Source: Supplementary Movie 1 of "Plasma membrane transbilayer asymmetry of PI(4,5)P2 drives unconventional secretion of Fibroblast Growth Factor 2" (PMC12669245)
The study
The authors use artificial lipid vesicles and CHO-K1 cells to test whether the distribution of the lipid PI(4,5)P2 between the two membrane leaflets matters for FGF2-dependent membrane pore formation and FGF2 secretion. In vesicles, the lipid kinase PIP5K1C, with Mg2+ and ATP, is added from outside to convert PI(4)P into PI(4,5)P2.

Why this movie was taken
It is a check on the kinase treatment itself. A single giant unilamellar vesicle with a plasma membrane-like lipid mix and 5 mol% PI(4,5)P2 is immobilised on glass; no cells are filmed and no FGF2 is listed among the additions. Mg2+, ATP, PIP5K1C and the small dye Alexa-647 are added to the outside at time 0. Confocal panels: left, Rhodamine-PE membrane marker (red); middle, Alexa-647 tracer (gray), used to report whether the membrane lets small molecules through; right, apparently the merge. 15 frames, 1 min apart; printed clock 00:01:30 to 00:15:30 (h:min:s). Scale bar 10 µm.

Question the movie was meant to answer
During the kinase treatment, what happens to the vesicle membrane and to the tracer signal inside and outside the vesicle?

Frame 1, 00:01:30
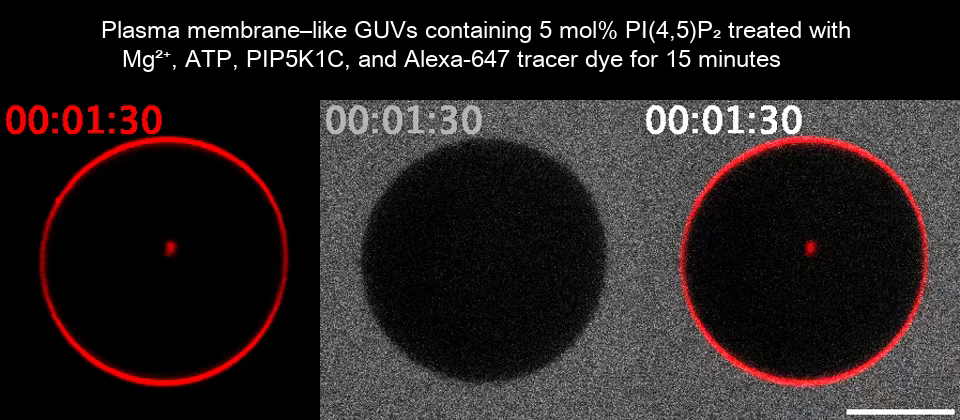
The vesicle is a stripped-down plasma membrane: a single lipid bilayer sealed around a watery lumen, with no cytoskeleton, channels or repair machinery, so its barrier depends on lipid packing alone. It carries 5 mol% PI(4,5)P2, presumably in both leaflets, since lipids usually distribute that way when vesicles form. PIP5K1C, added outside with Mg2+ and ATP, should reach only the outer leaflet; in cells it works on the inner one. Its substrate is PI(4)P, which is not listed for this vesicle, so it probably has little to convert and the movie is mainly a control for the treatment itself. The kinase can still dock here, since a close relative, PIP5KB, binds its product PI(4,5)P2 [PMC9470164]. Docking, or Mg2+ bridging of the anionic headgroups, could in principle strain or breach the bilayer. The movie tests that without FGF2, the pore-forming protein, and reports neither kinase nor PI(4,5)P2.

Ninety seconds after the additions, the bilayer is intact and sealed. Rhodamine-PE traces a continuous, smooth circle about 23 µm across, without gaps, large buds or separated domains visible at this resolution. Alexa-647, a small hydrophilic dye that crosses intact bilayers very poorly, fills the bath while the lumen stays dark right up to the membrane. A large or long-lived pore would probably already have let dye in; slow leakage needs later frames. The Rhodamine-PE spot in the lumen could be a trapped small vesicle, a lipid clump or an inward fold of the membrane cut by the optical section.

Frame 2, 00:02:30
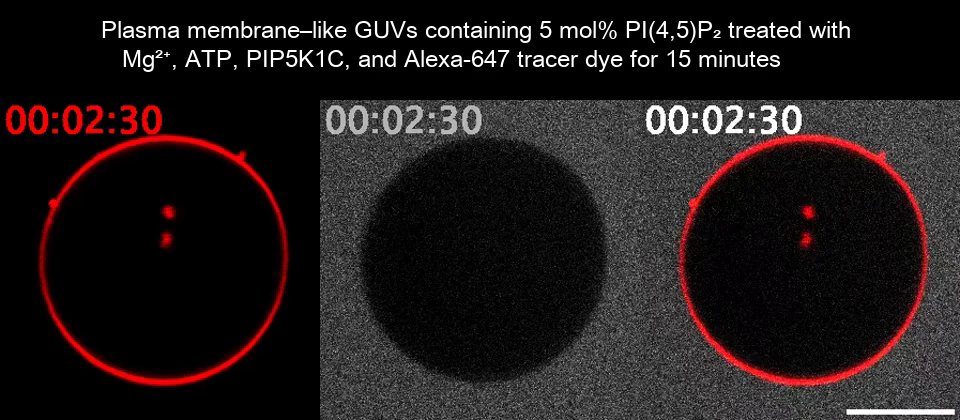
The bilayer keeps its barrier through the second minute of treatment: the lumen still excludes Alexa-647 right up to the membrane, and the Rhodamine-PE ring stays closed, round and the same size. The bath tracer has dropped by more than a quarter with no matching rise inside, so entry into this vesicle does not explain it. The membrane marker hardly changed, so a general loss of focus is unlikely; mixing, excitation or bleaching of the tracer might explain the drop.

What is new is membrane material at the surface. Two small Rhodamine-PE bumps now sit on the outer face of the upper membrane. They could be small vesicles from the bath sticking to it, perhaps helped by Mg2+ bridging anionic headgroups, or outward buds raised by kinase docking on the outer leaflet. One frame cannot separate these, and neither breaches the seal. A second lumenal spot has also appeared, more likely a trapped vesicle, clump or existing inward fold drifting into the optical section than a fresh bud, since no invagination is seen at the membrane.

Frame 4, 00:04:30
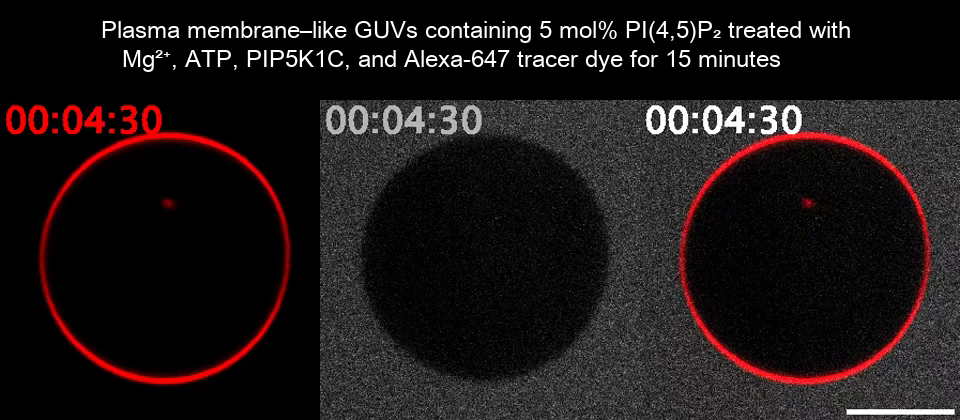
The bilayer is still sealed four and a half minutes into the treatment. Alexa-647 remains excluded right up to the membrane, and the Rhodamine-PE ring stays closed, smooth and essentially the same size, so neither a lasting breach nor appreciable membrane loss is visible. The bath tracer fell further by 3:30 and then levelled off at about 60% of its starting brightness. The lumen did not brighten, so the missing signal did not go into this vesicle.

The two outer bumps were gone within a minute and have not returned, which weakens the idea of buds growing steadily under the treatment. They were more likely small attached vesicles or lipid clumps that detached or slid along the fluid membrane out of the optical section. At 3:30 a smaller bump on the lower left flank came and went in the same way, and loose Rhodamine-PE material passed through the bath, so free membrane fragments are available to stick. The lumenal spots also vanished, and one dim spot then appeared, as expected if lumenal particles move through a thin section. PIP5K1C may be docked on the outer leaflet meanwhile, but nothing here reports it.

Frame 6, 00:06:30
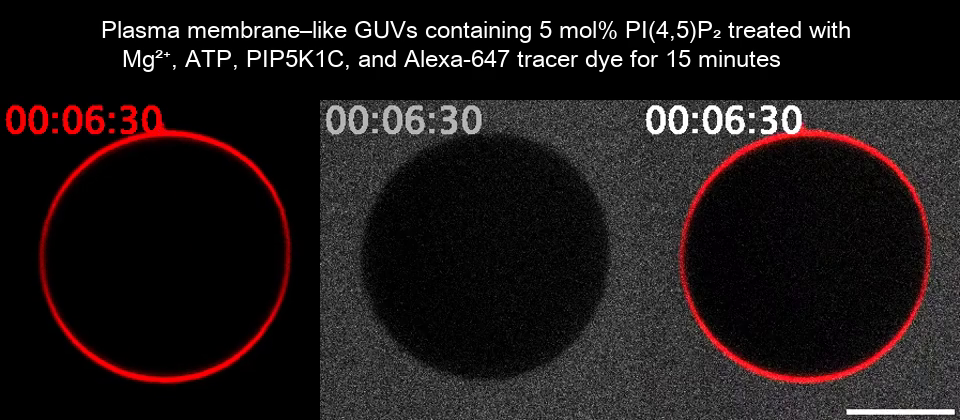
The bilayer still holds its seal at six and a half minutes. Alexa-647 is excluded right up to the Rhodamine-PE ring, which stays closed, round and essentially unchanged in size. The bath tracer has stopped falling and is creeping back up, again without a matching change in the lumen. Neither a stable pore nor appreciable loss of membrane area has developed, although small or brief defects could escape this assay.

Outer membrane material has reappeared. A small Rhodamine-PE cluster sat on the vesicle's upper flank at 5:30, and that site is smooth again now. A smaller bump at the top, partly hidden by the printed clock, may be the same cluster after sliding about 8 µm, plausible for an attached particle diffusing on fluid lipid within a minute, or it may be another one. This coming and going fits mobile, loosely attached lipid debris better than buds growing in place. The lumenal spot faded and then vanished, consistent with a particle leaving the optical section.

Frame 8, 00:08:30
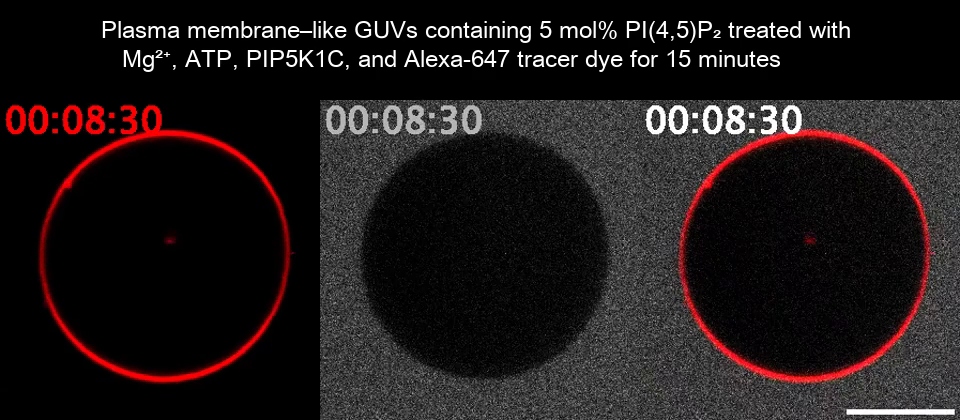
The bilayer remains a working barrier eight and a half minutes into treatment. Alexa-647 stays in the bath, where its signal continues a slow rise, with no detectable filling of the lumen, and the Rhodamine-PE ring stays closed, round and essentially the same size. Any slow leak is still below what this assay resolves.

The membrane keeps picking up and losing lipid material without breaching. A bright clump sat on the outer right flank at 7:30 and was gone a minute later, leaving only a faint speck just outside the membrane nearby. A smaller spot then appeared on the upper left flank, about 25 µm away around the circumference, so it is probably a different particle; it bulges mostly toward the lumen. Such turnover favours loosely attached debris over buds growing in place.

A dim lumenal spot returned and lies only about 1 µm away a minute later. A free small vesicle should usually wander farther, so this one may be tethered, or a second particle may have replaced it.

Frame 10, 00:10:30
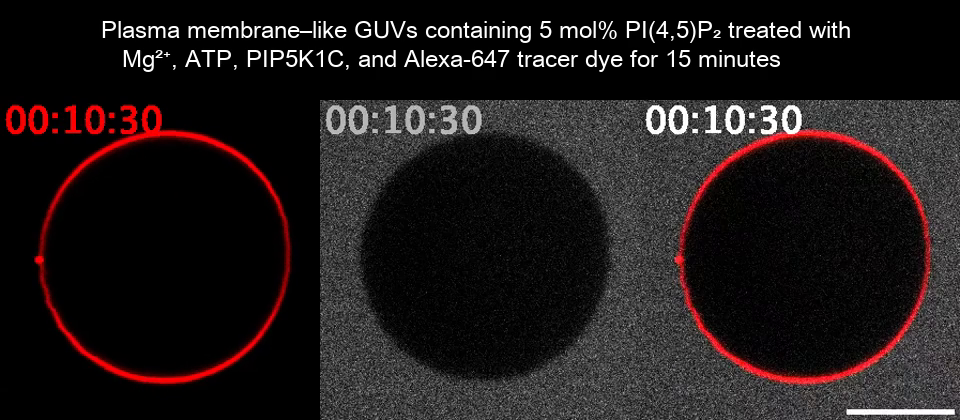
The bilayer stays sealed at ten and a half minutes, but for the first time part of it looks rippled. The lower-left Rhodamine-PE contour, smooth a minute earlier, now has several shallow, submicrometre undulations, while Alexa-647 is still excluded from the lumen and vesicle size is essentially unchanged. Ripples without leakage suggest that the membrane can bend locally without opening. Slack from slight water loss, the pull of attached lipid, or another mechanical disturbance could produce them; expansion of the outer leaflet by the kinase is less likely in a vesicle with no listed PI(4)P to convert. Because the opposite flank stays much smoother at the same height in the scan, whole-vesicle shaking is unlikely, though brief local motion remains possible. One frame cannot show whether the ripples last.

A compact bead now sits on the outer left flank, next to the rippled stretch. A clump drifted through the bath about 7 µm from the membrane a minute before, so the bead may be that material attaching; the link to the ripples is a guess. The lumenal spot has gone, which weakens the tethering idea.

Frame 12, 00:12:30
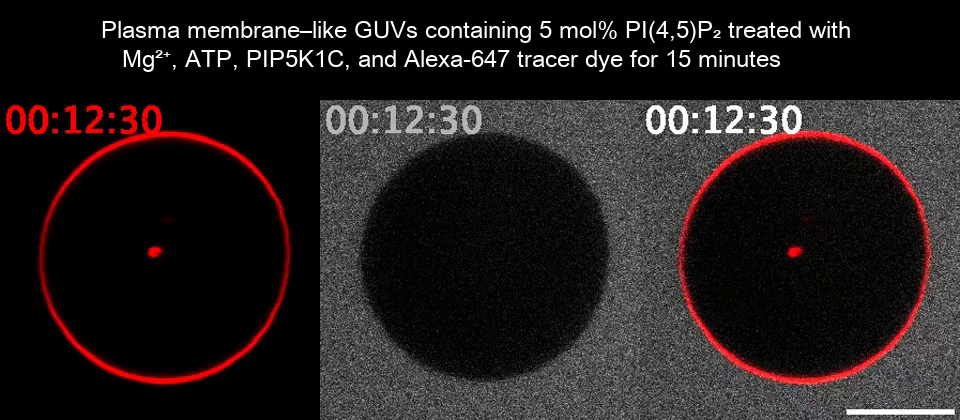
The bilayer has smoothed out its lower-left ripples without losing its seal. That contour was even again within a minute and remains nearly so, while Alexa-647 is still excluded and vesicle size is unchanged. Steadily growing slack would be expected to leave lasting or increasing ripples, so a brief fluctuation or local disturbance now fits better. The upper-right contour looks slightly uneven, but too little to call a new event. The bath tracer now climbs faster and has regained most of its early loss, yet the lumen does not follow, a further sign that the barrier holds.

Lipid particles remain mobile on both sides. At 11:30 a larger clump sat about 2 µm from the earlier left-flank bead and straddled the membrane, mostly on the lumenal side; another clung to the outer right flank, and a third lay in the lumen near the bottom. All are now gone from those places, and a bright particle sits near the lumen's centre, with a faint speck about 3 µm from it. The bright particle may be the bottom one, or lumenal material from the left clump, about 11 µm away in either case and within reach of Brownian motion in a minute. Inward budding cannot be excluded, but no neck is visible.

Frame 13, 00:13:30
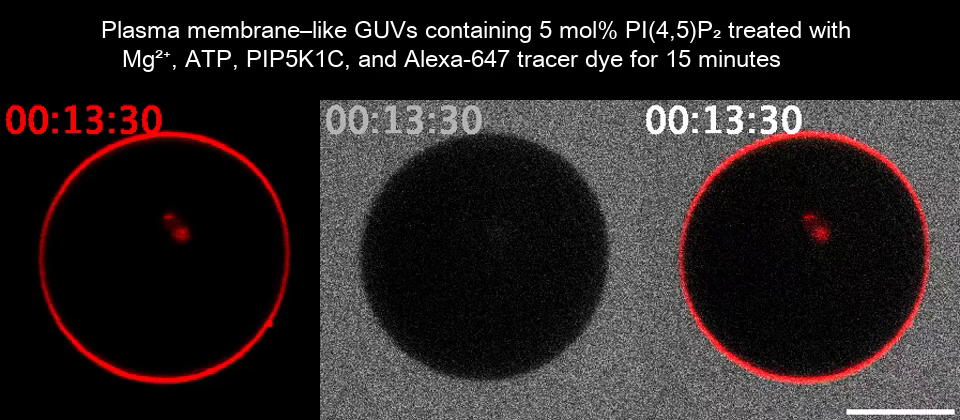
The bilayer still works as a barrier thirteen and a half minutes into treatment. Alexa-647 brightens by about 30% in the bath within a minute, to above its starting level, without a matching rise across the lumen, and the Rhodamine-PE ring stays closed, smooth and the same size. The brighter bath argues against bleaching as the sole cause of its earlier dimming. The membrane marker did not brighten with it, so a general focus change is unlikely; mixing or tracer excitation fits better.

Inside, the compact lumenal particle is replaced by a broader, two-lobed structure about 3 µm away, its lobes joined by a dimmer bridge. Its upper lobe sits where a faint speck lay a minute earlier, so the bright particle may have drifted beside it. A weak but clear tracer haze overlaps the lower lobe, reaching about a tenth of the bath signal. Simple signal crossover is unlikely, because the equally bright Rhodamine-PE particle a minute earlier gave none. The structure probably holds or binds dye. In other charged vesicles, inward membrane tubes open to the bath fill with external solution [PMC6081385]; an inward fold of that kind, or a small vesicle pinched from one, is a guess here. The rest of the lumen stays dark, so this is not a leak. A new small bead on the lower right flank fits the continuing turnover of attached lipid.

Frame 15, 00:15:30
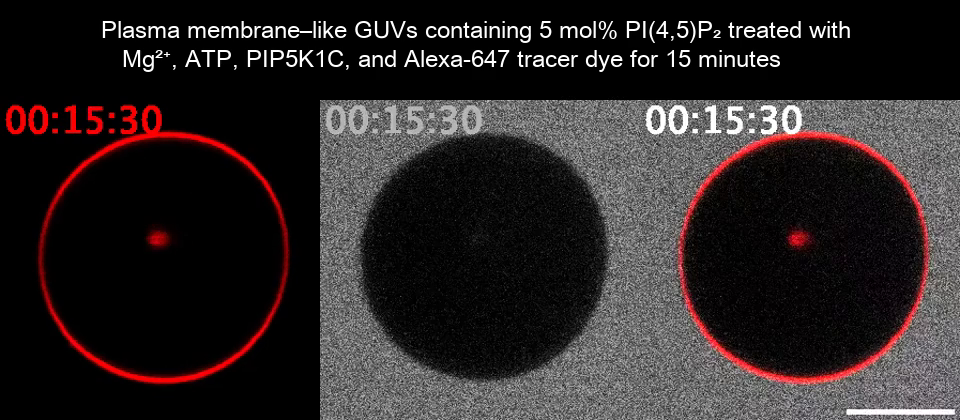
The bilayer reaches the end of the kinase treatment still acting as a barrier. Alexa-647 stays in the bath, now about a quarter brighter than at the start, while the lumen is no brighter than it was then; the Rhodamine-PE ring is closed, almost entirely smooth and essentially the same size. The lower-right bead was gone within a minute and the ripples have not returned, so neither progressive budding nor lasting slack developed.

The two-lobed lumenal structure gave way to a barely visible speck at 14:30, then a single broad spot about 2 µm from where its brighter lobe lay. This fits trapped or tethered lipid moving through the optical section, though its identity is uncertain. A tracer haze again overlaps the spot, centred on it, and was absent when only the speck was in view, so the dye signal travels with this structure. Carried or bound dye explains that better than crossover, since other equally bright particles lacked it.

For this vesicle, the treatment alone caused no detectable leak. That would help attribute later leakage to FGF2, but kinase binding and activity are not measured here, and very small or brief defects could be missed.

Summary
This vesicle is a sealed lipid bilayer with no cytoskeleton or repair machinery, so lipid packing alone keeps hydrophilic dye out. It was made with PI(4,5)P2, the product of PIP5K1C; the substrate, PI(4)P, is not listed. The movie therefore tests mainly whether the kinase, Mg2+ and ATP damage the barrier; it reports no reaction.

From 1:30 to 15:30 the bilayer stayed closed, about 23 µm across, and the lumen did not fill with Alexa-647. The bath tracer fell about 40% by 3:30–4:30, then rose slowly and, after 12:30, sharply, ending about 25% above its start. The lumen did not follow and the membrane marker faded only slightly, so neither uptake nor bleaching alone explains it. A smaller dip and recovery in the companion PI(4)P vesicle movie suggests a bath or imaging effect, such as mixing.

Rhodamine-PE particles came and went at the membrane from 2:30 to 13:30, probably loosely attached lipid debris. Shallow ripples marked the lower-left membrane at 10:30 and had smoothed out by 11:30. Lumenal particles appeared and vanished throughout. No lasting buds, slack or loss of membrane area developed.

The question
The bilayer remained intact and excluded the tracer: Alexa-647 stayed in the bath while the lumen remained dark up to the Rhodamine-PE ring. The movie answers this clearly for this vesicle and time window. The start and end frames (1:30 and 15:30) show it best, with 4:30, 8:30 and 12:30 confirming it between; the ripples at 10:30 did not open the barrier. Filling would have been obvious: in the companion FGF2 movie, lumen signal climbed from under 10% to nearly 80% of the bath within a few frames. The haze at a lumenal particle at 13:30 and 15:30 is local, not filling. Very slow leaks or brief defects could escape detection. The movie does not show that the kinase bound or worked, nor how typical this vesicle is.

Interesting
1. A lumenal structure carries tracer signal at 13:30 and 15:30, about a tenth of the bath at its centre, well above noise; the equally bright particle at 12:30 shows none. Crossover is therefore unlikely. Dye binding, or an inward fold or pinched vesicle holding bath dye, is possible; inward tubes open to the bath are known in other charged vesicles [PMC6081385]. That the haze is real is moderately certain, its cause is not. Rapid z-stacks would look for a neck, and bleaching the haze would show whether it refills from the bath.

2. Of 13 lumenal spots, 12 lie within a patch about 4.5 by 7 µm near the middle of the lumen; only one, at 11:30, lay near the bottom membrane. A free small particle should roam the lumen between frames. A tether, inward tube or larger nested structure could confine them, but at least two particles are present and selective focus could mislead. Low to moderate confidence. Fast three-dimensional tracking would decide.

3. The membrane rippled locally and smoothed within a minute. Temporary slack, particle attachment or disturbance could do this; kinase-driven leaflet expansion is a much weaker guess, because the ripples did not last and little substrate is expected. The ripples are moderately certain, their cause is not. Fast imaging of many vesicles with and without PI(4)P, and with dead kinase, would test it.

